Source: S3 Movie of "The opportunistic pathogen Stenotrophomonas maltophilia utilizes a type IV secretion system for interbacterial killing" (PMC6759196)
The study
The authors ask what a chromosomally encoded type IV secretion system (T4SS) of S. maltophilia strain K279a does when this opportunistic pathogen meets other bacteria. They mix it with other species on agar, using the wild-type or a mutant lacking the T4SS coupling ATPase VirD4, and follow single cells by time-lapse microscopy.

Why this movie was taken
It is one of a set in which different Gram-negative species are paired with S. maltophilia. Here wild-type S. maltophilia (T4SS intact; no fluorescent label, dark rods in phase contrast) is mixed with Klebsiella pneumoniae expressing red fluorescent protein (red rods). Cells are pressed between an agar slab and a cover glass. Single panel, phase contrast overlaid with red fluorescence, 100x objective. One image every 10 min, 19 frames, clock in hours:minutes from 00:00 to 03:00. Scale bar 5 µm. The frames carry no strain label; the identification rests on the caption and file order.

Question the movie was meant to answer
What happens to each species over time, when cells are touching and when they are apart?

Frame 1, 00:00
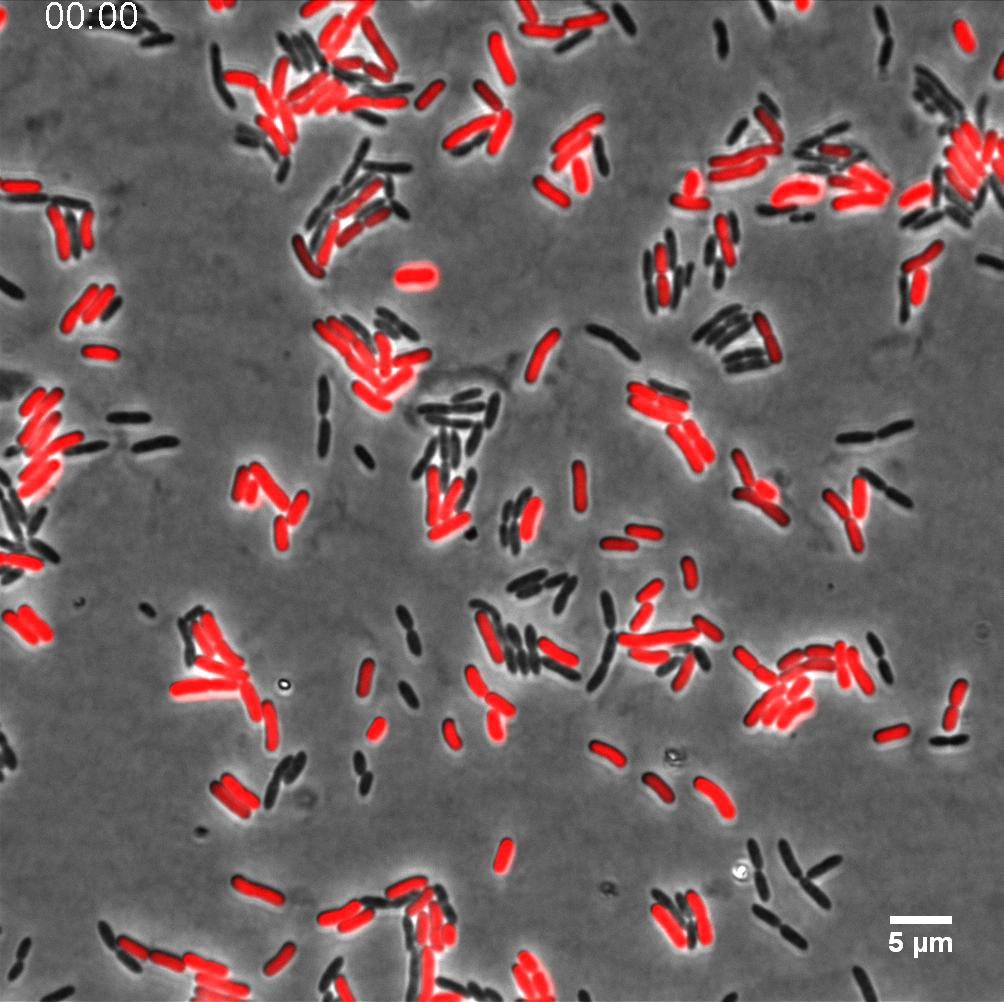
Two Gram-negative rods share a surface here: *S. maltophilia*, slim and unlabelled, and *K. pneumoniae*, stouter and filled with cytoplasmic RFP. Both divide by elongating and pinching at midcell, and pressed under agar the daughters tend to stay beside their sisters, so growth can bring the species into contact. *S. maltophilia* carries an intact T4SS, an envelope-spanning machine. In the related *Xanthomonas* system, VirD4 recruits toxic effectors that attack the cell wall or membranes of touching neighbours, and immunity proteins keep the producer safe, at least partly from its own effectors (PMC10933484). In other co-cultures, T4SS effectors of strain K279a reduced *K. pneumoniae* survival (PMC11253643). *Klebsiella* cells touching *S. maltophilia* should therefore lyse, abruptly losing RFP and phase density, while isolated ones keep dividing. A general toxin or starvation should not respect contact.

At 00:00 both populations look largely intact. Most *Klebsiella* retain RFP, and many cells of both species are constricted or lie as end-to-end pairs, suggesting recent growth. Mixed clusters already place the two side by side, and single-species groups and loners provide internal controls. RFP varies between *Klebsiella* cells, probably reflecting expression differences, so dimness alone is not injury. A few are very bright; the isolated one keeps a dense body beneath its fluorescence, so strong RFP is not damage either. One frame cannot show killing.

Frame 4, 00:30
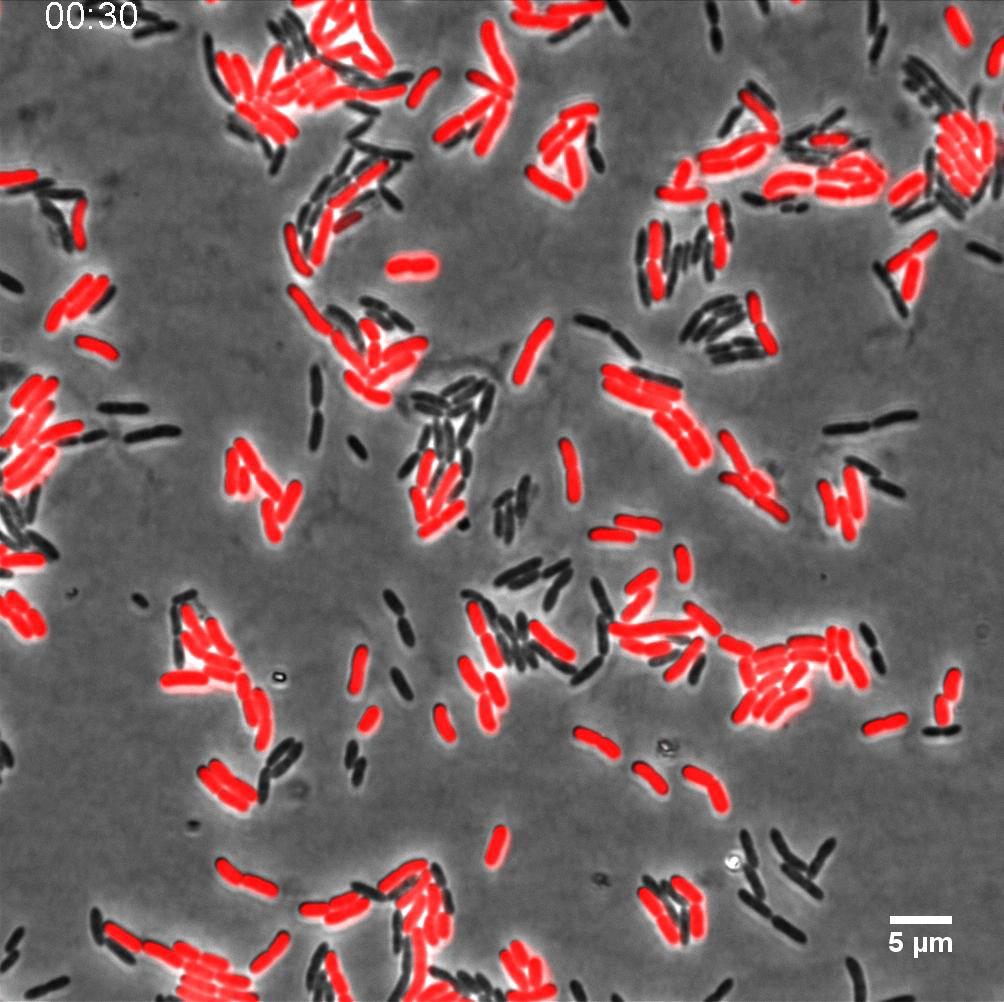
Contact-dependent killing has probably begun, while *Klebsiella* that avoid it keep growing. At least three *Klebsiella* pressed against *S. maltophilia* lost their RFP within the first 10 min, and two more did so by 00:20, one of them beside a small isolated *S. maltophilia* group. Some victims first appear as pale rods that then fade, so cytoplasm escapes while envelope remnants briefly hold shape. Such abrupt loss fits a breach in wall or membrane, rather than slow RFP dilution, as expected if T4SS effectors are delivered. The end-to-end partner of one victim has dimmed but keeps its rod shape and phase density; a partial leak is possible, but dimming alone does not show death.

Contact is not instantly lethal: a *Klebsiella* pair flanked by *S. maltophilia* survives and elongates, so delivery or accumulated damage probably varies. Isolated *Klebsiella* lengthen and constrict, including the very bright one. Survivors' stronger RFP suggests continued expression or maturation. *S. maltophilia* shows no obvious loss. This movie alone cannot tie the killing to the T4SS.

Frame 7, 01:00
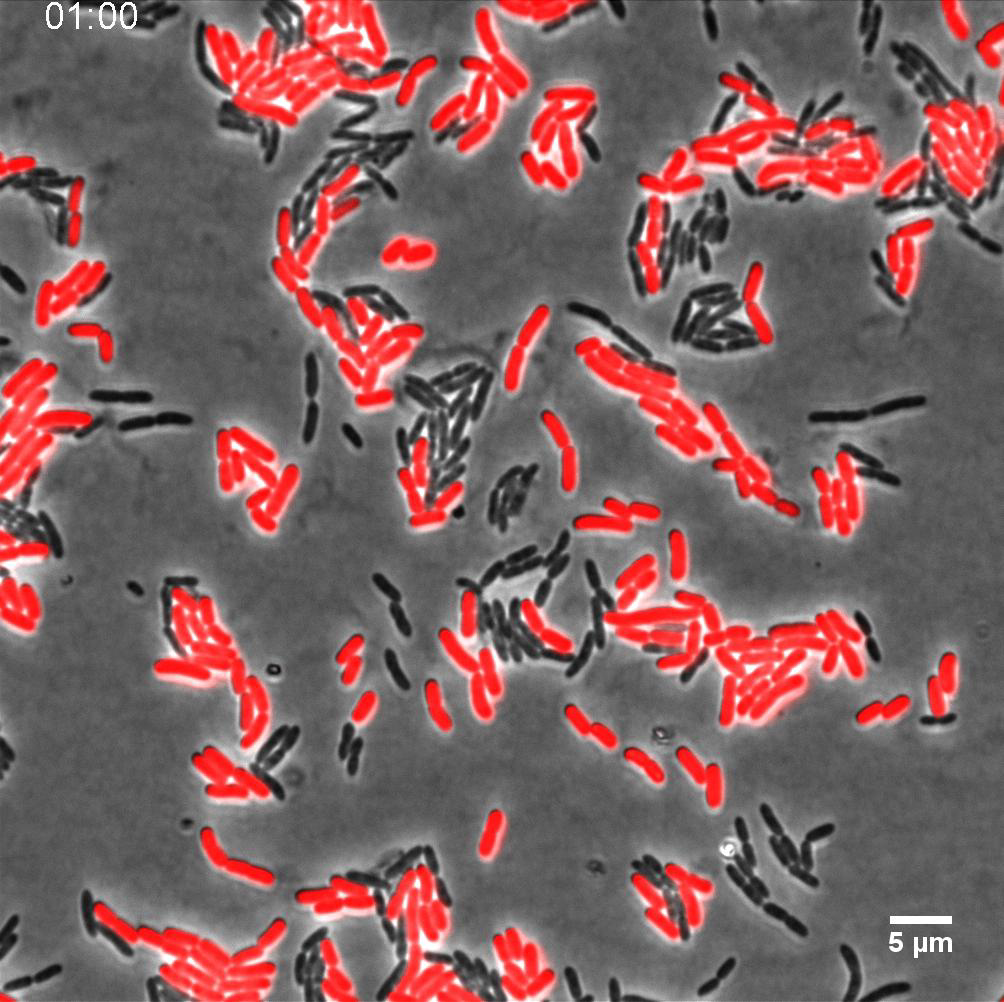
Killing continues at the contacts between species, but unevenly; at least seven *Klebsiella* lost their RFP in this half hour. Two end-to-end cells beside a row of *S. maltophilia* did so by 00:40, as did one wedged into another mixed cluster while its neighbours survived. Single cells in two further clusters followed by 00:50, and an end-to-end pair along an *S. maltophilia* file by 01:00. Most leave only pale remains by the next 10-min image, which fits lysis, perhaps through T4SS effectors weakening the wall or membrane. *S. maltophilia* remain intact and grow, shifting into some of the vacated space.

Isolated *Klebsiella* keep elongating and separating into daughters, and *Klebsiella*-only groups expand, so starvation or a freely diffusing toxin is a poor explanation. Yet a pair flanked by *S. maltophilia* still survives, as does a pair touching the tip of another *S. maltophilia* group. Contact therefore seems to carry a risk rather than immediate death, probably because productive delivery is rare or damage must accumulate. The *Klebsiella* that had dimmed beside a victim is brighter again, so it had not leaked fatally.

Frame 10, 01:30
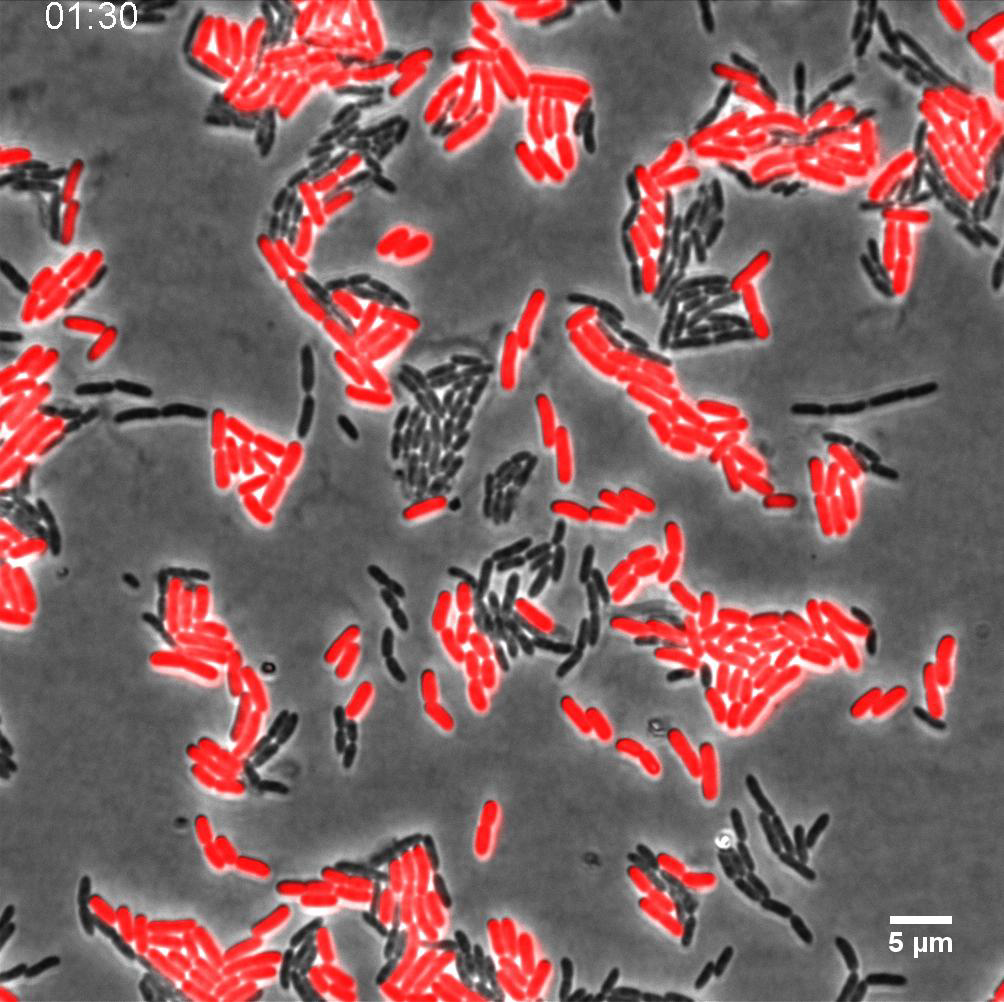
*S. maltophilia* is eliminating *Klebsiella* in bursts along shared borders, with at least nine lost in this half hour. Three of four *Klebsiella* tucked against one *S. maltophilia* patch lost RFP by 01:10, and its rods now pack that space among a little debris; the fourth survives, still at the edge. In the ring-like cluster, one of two end-to-end *Klebsiella* lysed by 01:20 while its neighbour persists, so damage probably reaches threshold cell by cell. Three other cells touching *S. maltophilia*, each in a different cluster, were lost in that same 10 min. A long *Klebsiella* touching *S. maltophilia* then lost RFP between 01:20 and 01:30.

The ring cell and the long cell left pale, rod-shaped ghosts, so here too the cytoplasm escaped before the envelope fell apart. That suggests a breach in wall or membrane, but cannot identify the effector.

*Klebsiella* packed tightly among their own kind stay bright and multiply, so crowding alone is an unlikely cause. Isolated ones elongate too, and many contacting cells still survive, keeping killing local and probabilistic.

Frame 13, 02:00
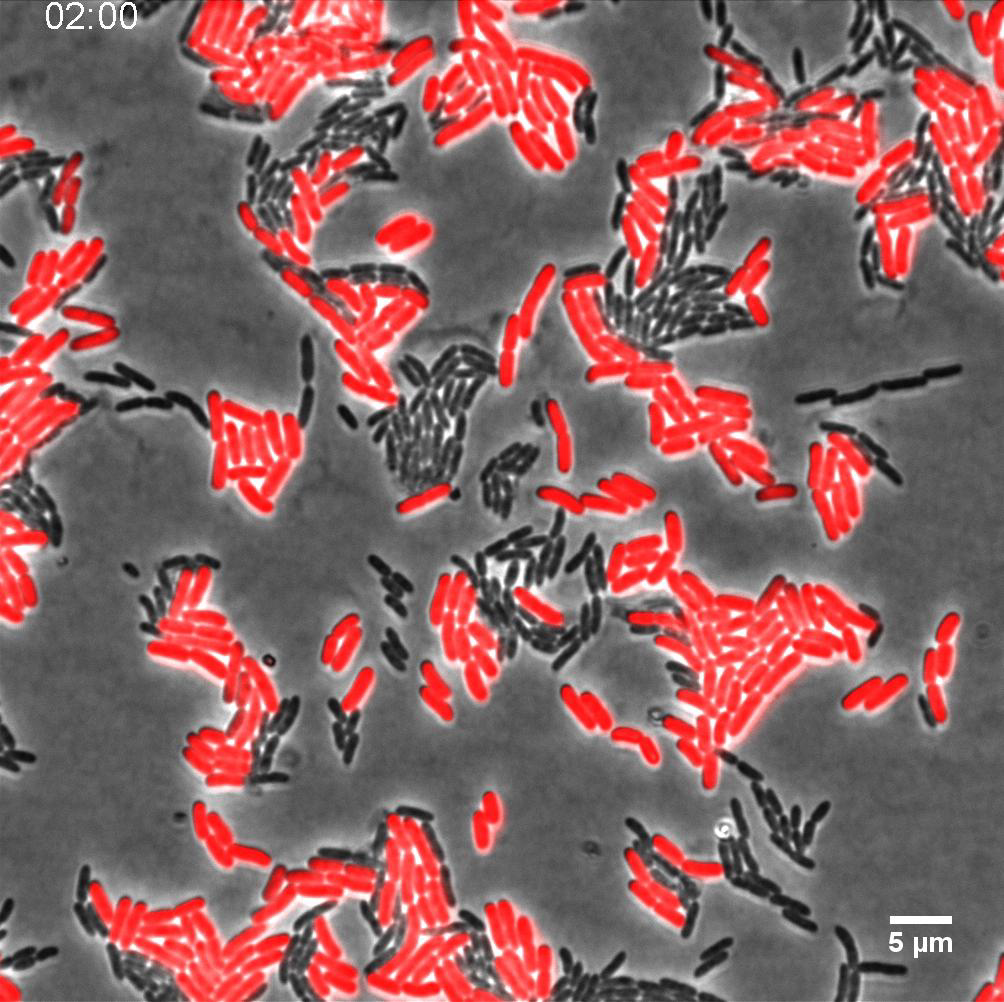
Growth is creating new contacts, and one gives a clear before-and-after test. A *Klebsiella* in a side-by-side pair kept its RFP while a small *S. maltophilia* patch lay a short distance away. By 01:50 the patch's leading rod had reached its end, and by 02:00 that cell had lost its RFP, leaving a faint smear at its former pole, while its partner, farther from the patch, remained intact. A slim, unlabelled rod about 2.2 µm long now lies where the victim was. It looks like *S. maltophilia* and has probably come from the patch, so the attackers may be moving as well as growing. The timing strengthens contact-dependent lysis and suggests that, once delivery succeeds, a fatal breach can follow within minutes.

At least four other *Klebsiella* were lost, fewer than in the previous half hour. Delivery still looks like the uncertain step: the *Klebsiella* lying along the base of the large *S. maltophilia* patch and the one inside the ring-like cluster both survive the whole interval despite prolonged contact. They may receive few effectors, or repair the damage, but the movie cannot distinguish these.

Away from *S. maltophilia*, a constricted lone *Klebsiella* has separated into two daughters, and *Klebsiella*-only interiors keep multiplying. *S. maltophilia* also multiplies without obvious loss, so *Klebsiella* can still expand where few of its cells meet the attacker.

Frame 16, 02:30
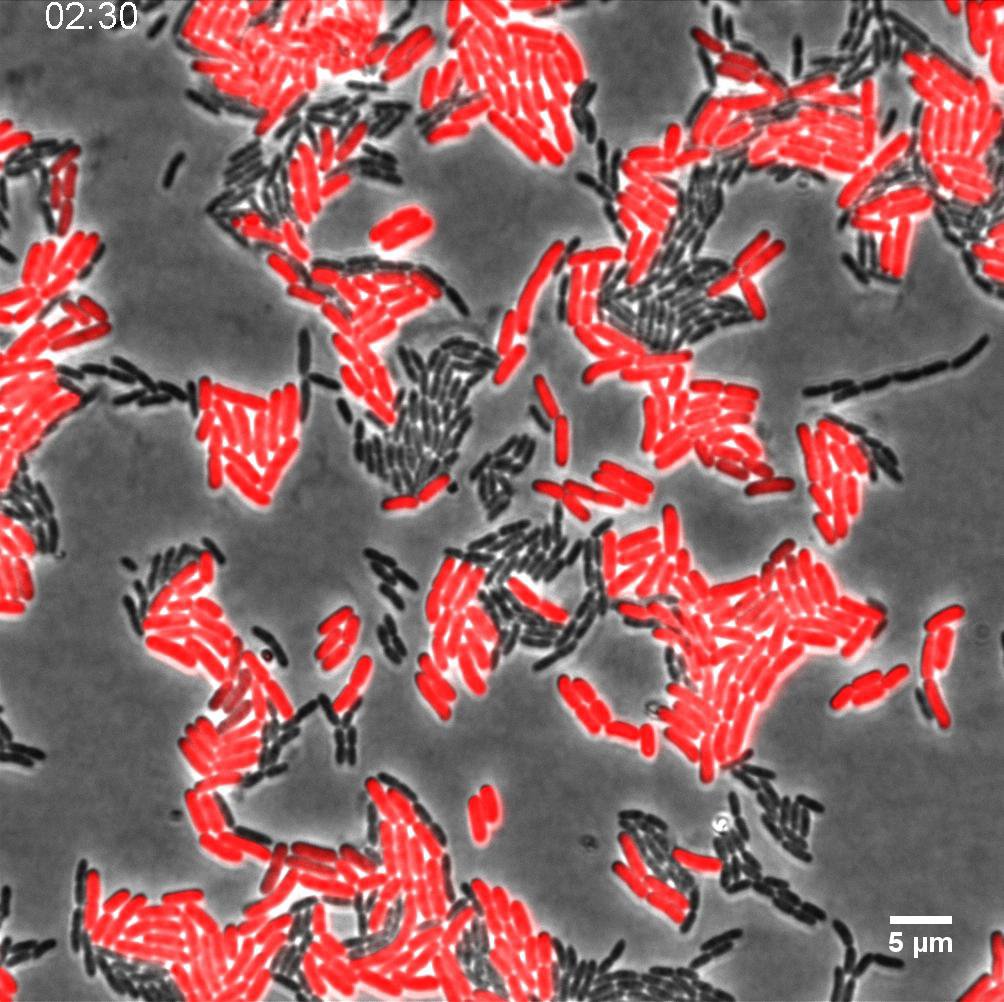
*Klebsiella* is still being lost at mixed borders, and one dying cell now shows how its envelope fails. In the small mixed cluster whose *S. maltophilia* are flanked by *Klebsiella* on both sides, one *Klebsiella* lost its RFP by 02:10, and unlabelled rods now fill its place. At the edge of another cluster, *S. maltophilia* rods closed around a *Klebsiella* by 02:20; it lost its rod shape and by 02:30 had become two round, RFP-filled bodies. Rounding fits loss of the wall that holds a rod in shape, and in *X. citri* an unrestrained lysozyme-like T4SS effector also turns rods spherical as the envelope fails (PMC10933484). That makes wall attack likely here, without naming the effector.

*S. maltophilia* is also starting to move. Rods pushed out into a wedge around that cell, and a separate rod appeared by 02:20 on open agar about 5 µm from the nearest patch, where none lay at 02:10.

The *Klebsiella* along the base of the large patch has divided, and the one inside the ring-like cluster has pinched into two daughters; all keep their RFP. Prolonged contact therefore need not stop wall synthesis or cytokinesis, favouring rare productive delivery over steady damage. Elsewhere, a few neighbouring *Klebsiella* inside a column have dimmed but still lengthen, so they are alive and probably carry less RFP. *Klebsiella*-only groups keep expanding.

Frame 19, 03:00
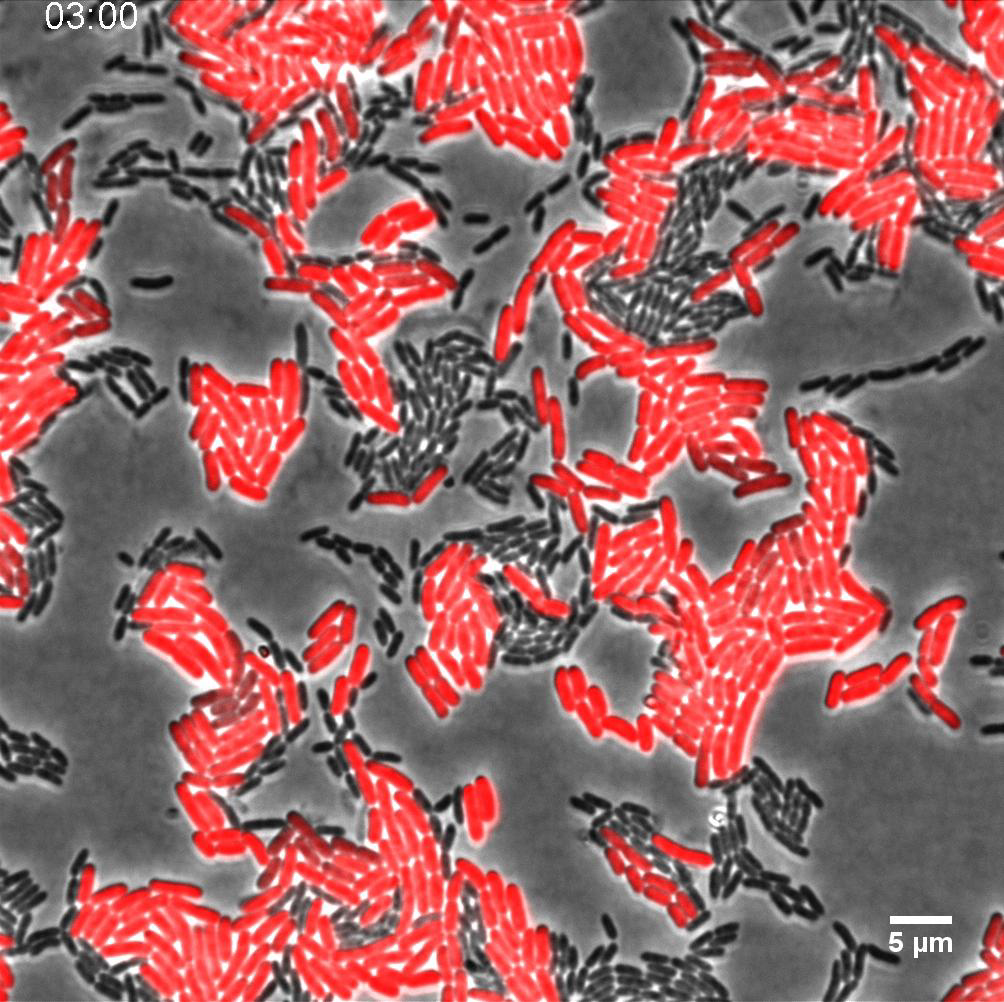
*S. maltophilia* is now spreading as well as killing. Between 02:40 and 02:50, rods fanned out about 8 µm from one patch onto open agar, and by 03:00 separate rods lie well away from several groups. This is too fast for growth pushing, so twitching by type IV pili is likely; K279a carries the pilus genes (PMC6984648), though liquid flow under the agar could also contribute. Moving rods can reach *Klebsiella* that growth alone would not.

The clearest killing is at the tip of a large *S. maltophilia* patch. The touching end cell of a *Klebsiella* chain lost RFP by 02:40 and remained a pale, non-growing rod to 03:00, while the next cell stayed bright, so its envelope was breached without disintegrating. The *Klebsiella* that had rounded up among *S. maltophilia* was gone by 02:40. By contrast, a dim cell in the *Klebsiella* column constricted and divided by 02:50, so dimming there is low RFP, not death.

The daughters of the ring-enclosed *Klebsiella* remain bright, and *Klebsiella*-only groups still expand. After three hours killing is local and incomplete, and *S. maltophilia* shows no obvious loss. In the companion movie with the VirD4 mutant, *Klebsiella* in contact keep their RFP for three hours, so the killing here probably needs the T4SS, although that field holds fewer *S. maltophilia*.

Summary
*S. maltophilia* grew and killed some of its *K. pneumoniae* neighbours, while *Klebsiella* with few or no attackers beside it multiplied. In other co-cultures, T4SS effectors of strain K279a kill *K. pneumoniae* (PMC11253643). Losses began within the first 10 min. At least 30 *Klebsiella* lost their RFP abruptly, about 21 of them by 01:30, though late losses are harder to see in crowded groups. Between 01:00 and 01:30, *S. maltophilia* cleared all but one of the *Klebsiella* tucked against a large patch, and its rods packed the space. Many victims left pale rods or faint remains, so cytoplasm escaped before the envelope fell apart. One rounded into RFP-filled bodies at 02:20–02:30 and was gone by 02:40, fitting loss of the cell wall.

Killing remained patchy. The survivor at that patch and the ring-enclosed *Klebsiella* had both divided by 02:30. A lone *Klebsiella* became a small microcolony, and large *Klebsiella* groups expanded throughout. *S. maltophilia* also multiplied without obvious loss and, from about 02:20, began to spread across open agar. *Klebsiella* was removed locally, but its RFP-filled area still rose about threefold.

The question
Touching *S. maltophilia* carries a risk for *Klebsiella*: the pair of frames at 01:00 and 01:30 shows clearance at the large patch, and a *Klebsiella* beside a small isolated group at 00:00 is gone by 01:00. Contact is not reliably lethal, since contacting cells survive and divide through 03:00. *Klebsiella* apart from *S. maltophilia* grow, as the isolated lineage shows from 00:00 to 03:00, arguing against starvation or a freely diffusing toxin. *S. maltophilia* grows in both situations. In the companion movie with the VirD4 mutant, touching *Klebsiella* are not lysed in three hours, which supports T4SS dependence. That field holds only about a third as much *S. maltophilia* at the start, so exposure differs. Counts are minimum values, and strain identity rests on the captions.

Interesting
1. *S. maltophilia* disperses late: a separate rod appears on open agar by 02:20, and rods fan out about 8 µm between 02:40 and 02:50. Twitching could carry killers to new prey, and K279a carries type IV pilus genes (PMC6984648), although liquid flow might contribute. No such spread shows in the VirD4-mutant movie with *Klebsiella* or the wild-type movie with *E. coli*, so it depends on conditions. Confidence is moderate for active movement, low for pili. Faster imaging of a *pilT* or pilin mutant, with tracer beads, would separate these.

2. *Klebsiella* differ in survival beside attackers. Delivery may be rare, or capsule may shield some cells; group I capsules protect *Klebsiella* from a different contact weapon, the *V. cholerae* T6SS (PMC8486750). Variation is clear; its cause is a guess. Tracking contact time to death, comparing capsule-deficient *Klebsiella* and labelling T4SS components would test this.

3. RFP dimming does not mean death. Dim cells in one *Klebsiella* column kept lengthening and one divided by 02:50, and *Klebsiella* also dim late beside the VirD4 mutant, so dilution, reduced expression or bleaching can mimic leakage. Abrupt RFP loss with paling of the body is the better sign. Confidence is high that these dim cells live, low for why they dim. SYTOX Green, which RFP would not mask, plus lineage tracking should distinguish breached from living cells.

